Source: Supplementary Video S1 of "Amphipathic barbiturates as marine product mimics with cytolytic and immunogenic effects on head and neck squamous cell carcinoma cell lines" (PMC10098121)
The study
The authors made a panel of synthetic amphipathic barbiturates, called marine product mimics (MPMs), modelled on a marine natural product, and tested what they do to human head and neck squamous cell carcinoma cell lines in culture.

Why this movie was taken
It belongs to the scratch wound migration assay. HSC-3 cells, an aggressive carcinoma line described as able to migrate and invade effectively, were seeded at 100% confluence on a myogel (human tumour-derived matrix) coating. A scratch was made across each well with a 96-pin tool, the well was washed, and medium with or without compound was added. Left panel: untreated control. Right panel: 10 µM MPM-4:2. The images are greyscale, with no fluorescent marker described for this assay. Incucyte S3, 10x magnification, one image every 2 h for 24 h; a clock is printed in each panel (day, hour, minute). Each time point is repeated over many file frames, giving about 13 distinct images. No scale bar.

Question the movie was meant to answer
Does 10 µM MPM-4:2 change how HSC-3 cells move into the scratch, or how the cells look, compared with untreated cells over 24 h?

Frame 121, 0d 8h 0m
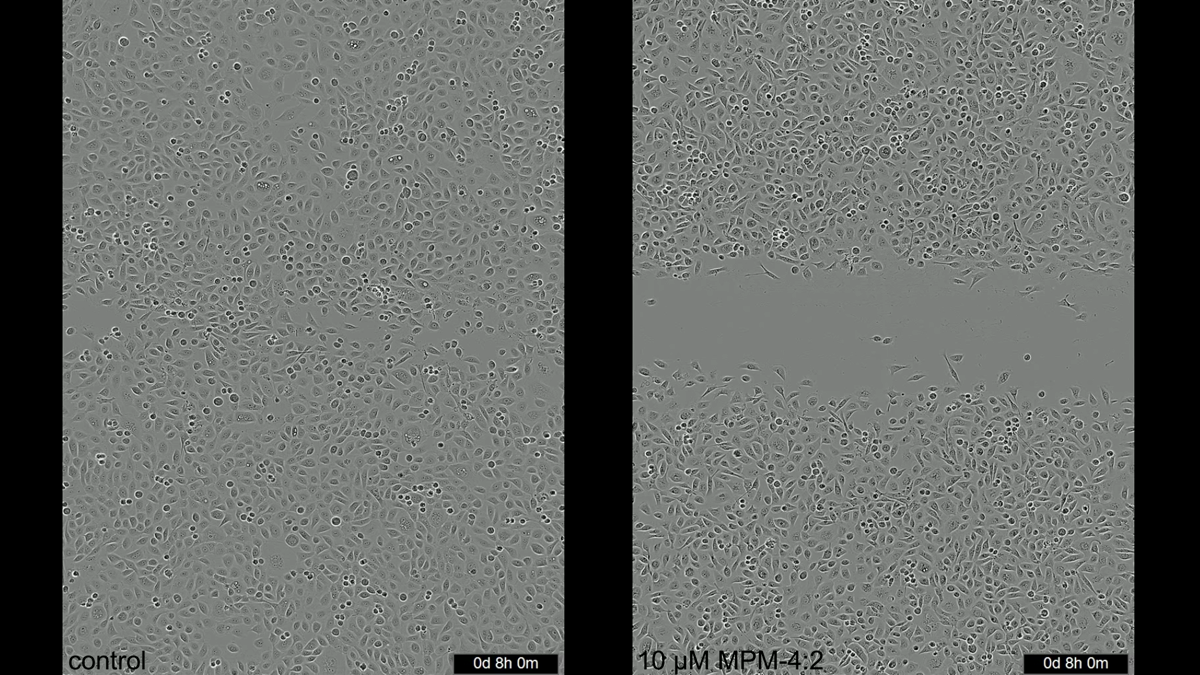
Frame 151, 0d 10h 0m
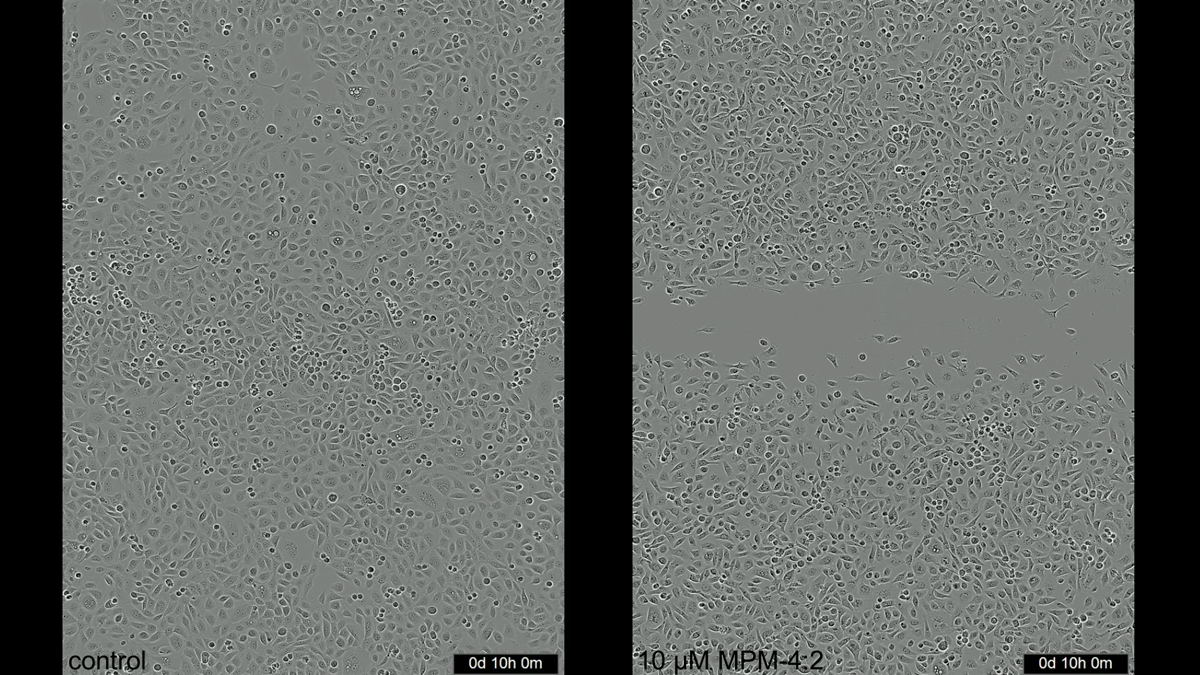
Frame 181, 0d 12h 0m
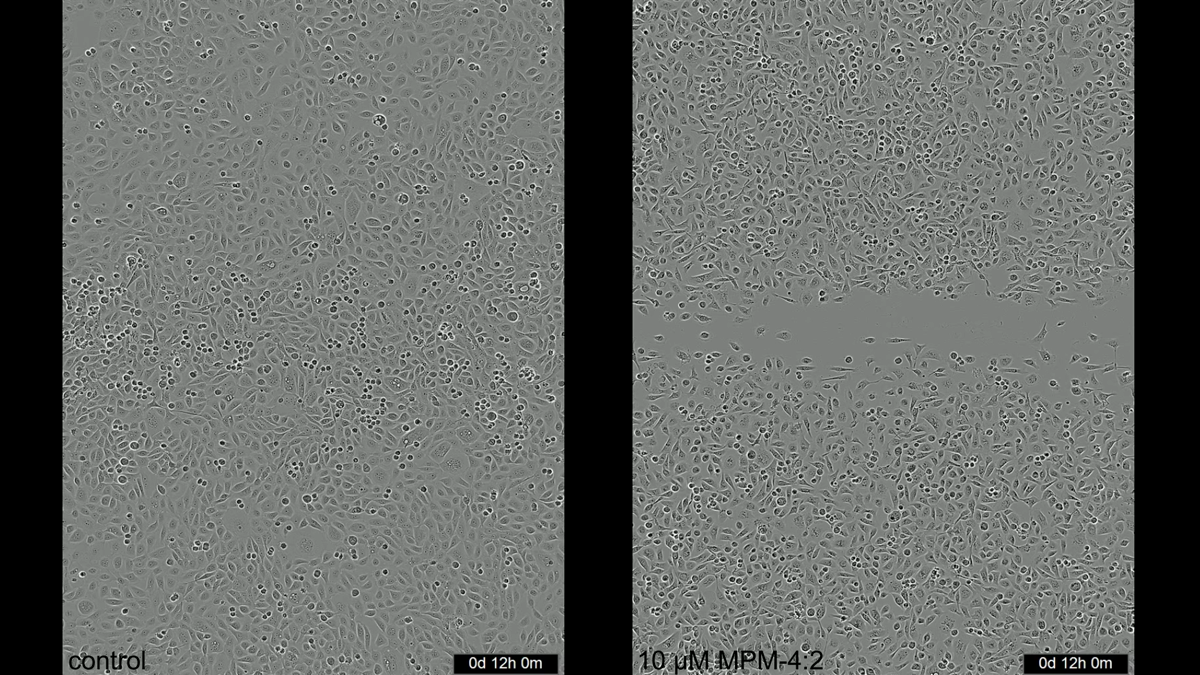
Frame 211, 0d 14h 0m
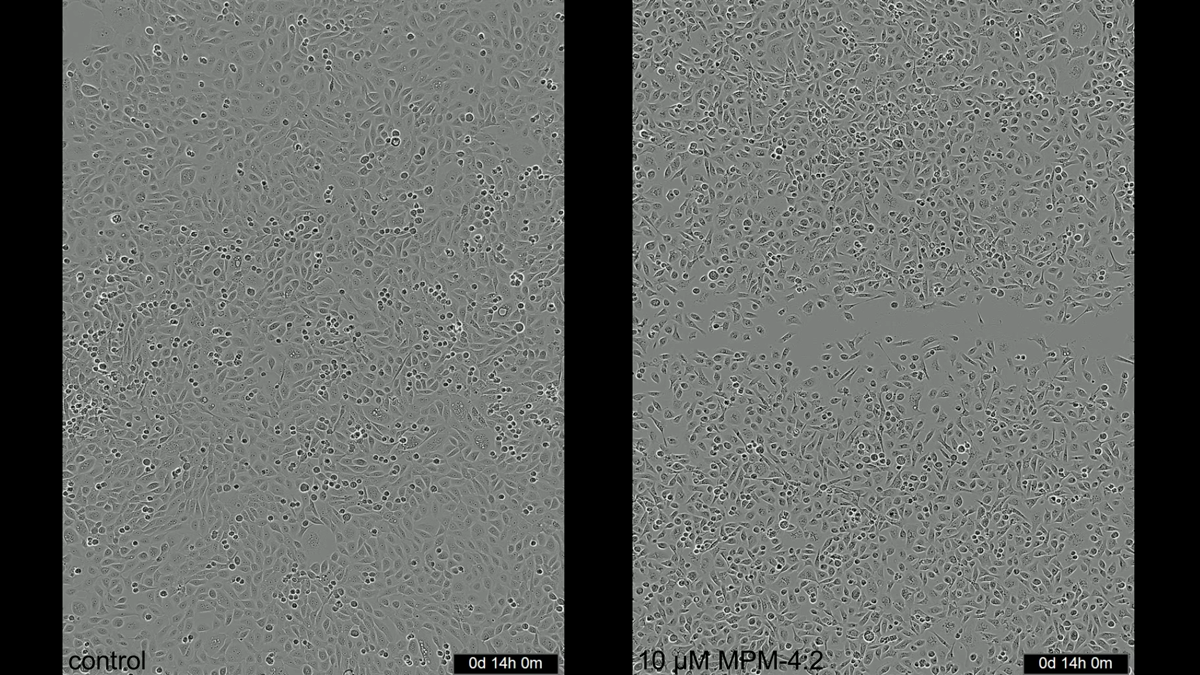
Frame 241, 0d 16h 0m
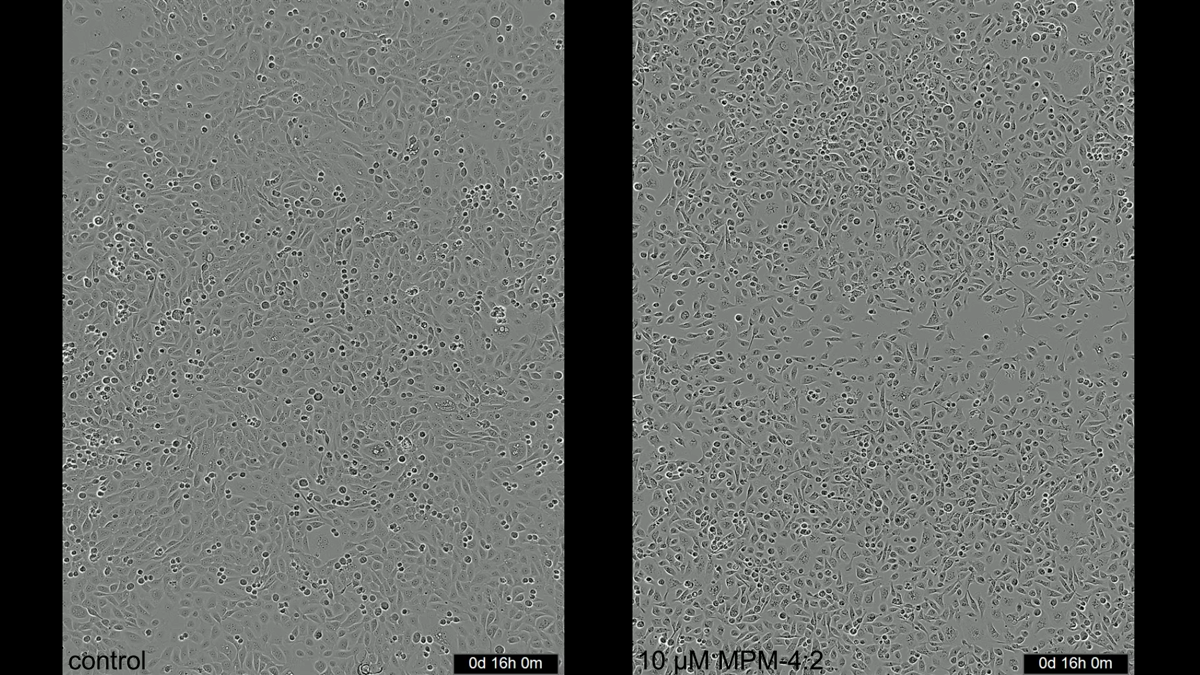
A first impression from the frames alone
Treated cells become slender and separate across the whole crowded sheet, uncoupling wound crossing from sealing. Seen: the treated sheet starts as a touching cobblestone. From about 8-12 h its cells look narrow, high in contrast and set apart, even far from the scratch. Cells have crossed the wound by 22-24 h, yet bare matrix remains between them although the sheet is still crowded. Control cells become broad, flat and continuous over the same period. Inference: the compound may limit spreading or cell-cell contact, separately from crawling. Part of the difference comes from the control flattening, so failure to flatten is as good a reading as active narrowing. A membrane-active amphiphile could act on cortical tension, integrin adhesion or junctions; none of these is visible here.

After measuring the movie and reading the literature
Drug-treated cancer cells never flatten into a sheet
In the single treated well of this movie, cancer cells given a lysosome-swelling compound became thicker-looking, grainier and separately outlined within 6 to 8 hours while untreated cells faded and flattened; their number did not drop, they were only briefly more slender, and they filled the scratch more slowly.

What could not be tested comes first: there is one treated and one control well, no other movie, and no stain. The cause is therefore inferred.

The reader saw something real. Far from the scratch, treated HSC-3 cells become dark, sharply haloed and grainy while control cells fade. At 6 h, 7, 7 and 8 of 8 treated tiles exceed every control tile for darkness, contrast and grain; from 8 to 24 h all 8 do on all three. A smaller offset is present at 0 h. Late on, the darkness gap comes mainly from control fading: strongly dark bodies fall from 62% to 34% in control and go from 69% to 84% in treated. Failure to flatten is thus the better description.

Three parts of the description fail or weaken. Slenderness differs only briefly: 36% against 27% elongated bodies at 8 h, equal by 12 h. Bare matrix across the sheet is not shown; smooth area there is lower in treated (2.8%) than control (6.9%), and thin cells look like bare ground. Excess open area exists only in the former wound, 9.6% against 1.3% at 24 h, and is still shrinking.

Cell loss does not explain it: the treated far count is 121 per 0.1 mm2 at 0 h and 125 at 24 h, and does not end below its start at four detector settings.

Uncoupling of crawling from sealing is not supported. Over 0-6 h the gap closes at 38 against 60 µm/h, slower in 10 of 10 strips than the control median. This slowing is no later than the shape change. The gap is closed in all strips at 8 h in control and 16 h in treated.

The likeliest cause is lysosomotropic stress that this dense sheet survives for a day. The paper shows swollen lysosomes in HSC-3 at this dose and time, with partial bafilomycin rescue. That the grain here is lysosomes is untested, and grain in wide treated cells, few in number, is nearly back to control level at 20-24 h. Death in progress and an adhesion effect remain open, and the focus test is weak.

The authors already cite this video for slow closure, affected cells said to be dying, and continued movement, and plot closure from four assays. MPM-1 vacuolates the same line; other cationic amphiphilic drugs vacuolate cells and slow closure in MCF7. What remains new is a time course in one well: kept count, failed flattening, and slow, patchy filling.

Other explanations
1. Ordinary dying and shrinkage, the authors' own reading (about 20%). For: MTS about half, caspase signal, falling red area. Against as the whole account: count does not fall over 24 h and cells still fill the wound. It overlaps the best explanation; image counts cannot tell live from dying cells.

2. Direct loss of junctions or integrin adhesion (about 12%). For: separately outlined cells and single cells in the wound (a check images). Against: no excess smooth area in the far sheet and no marker. TRPML1 loss lowering migration and adhesion makes a lysosome-to-adhesion route plausible.

3. Focus or well difference (about 7%). For: small offset already at 0 h (5 of 8 tiles for contrast and grain); edge slope of round cells in treated fell from 75.9 (n=6) to 56.7 (n=15), control 59.2 (n=15) to 55.9 (n=10), with fewer than 3 usable control cells at 8 h, so this focus test is weak. Against: late slopes match; the contrast gap survives blur (8.8 vs 5.9 at 24 h, 7.1 vs 6.6 at 0 h); no splice.

4. Lower treated density (about 1%). Against: equal or higher from 2 h on in most settings.

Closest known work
Nearest: PMC10098121 (source, opened): same video and dose; reports affected morphology, slow closure, continued movement, and swollen lysosomes in another assay. Left as new: the time course of failed flattening against control, the kept cell count, and residual open area after the gap closes, in one well.

PMC9481558 (opened): parent compound MPM-1 on HSC-3; TEM vacuoles, lysosomal swelling, cells round and stop moving by 6 h at about 80% confluence; killing depends on cell density. Differs: here cells stay spread and the wound fills; no wound assay in the passages read.

PMC7604408 (opened): cationic amphiphilic psychotropic drugs slow MCF7 wound closure and cause vacuoles visible by phase contrast; several speed HCT116, so the effect depends on cell line. Differs: other drugs and lines; sheet flattening not described in the passages read.

PMC10825694 (opened): TRPML1 loss lowers migration and adhesion through E-cadherin and beta1-integrin trafficking; genetic, a possible route only.

Searches 21-25, 28, 29, 33, 34 gave no title or opening with this exact picture.

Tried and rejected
Frame-to-frame correlation as a motion measure gave about 0.05 in both wells, so it is blind at 2 h intervals; nothing drawn from it. Whole-field body counts and shapes mixed wound and sheet and lost flat control cells. Smooth area marks bare matrix in the open wound (96-97% at 0 h) but not inside the sheet. My first onset of 4-6 h was too early: at 4 h only 2, 5 and 6 of 8 treated tiles exceed all control tiles, at 6 h 7, 7 and 8. The strictest detector lost control cells (1011 to 702) while treated rose (949 to 1043), because control bodies fade.

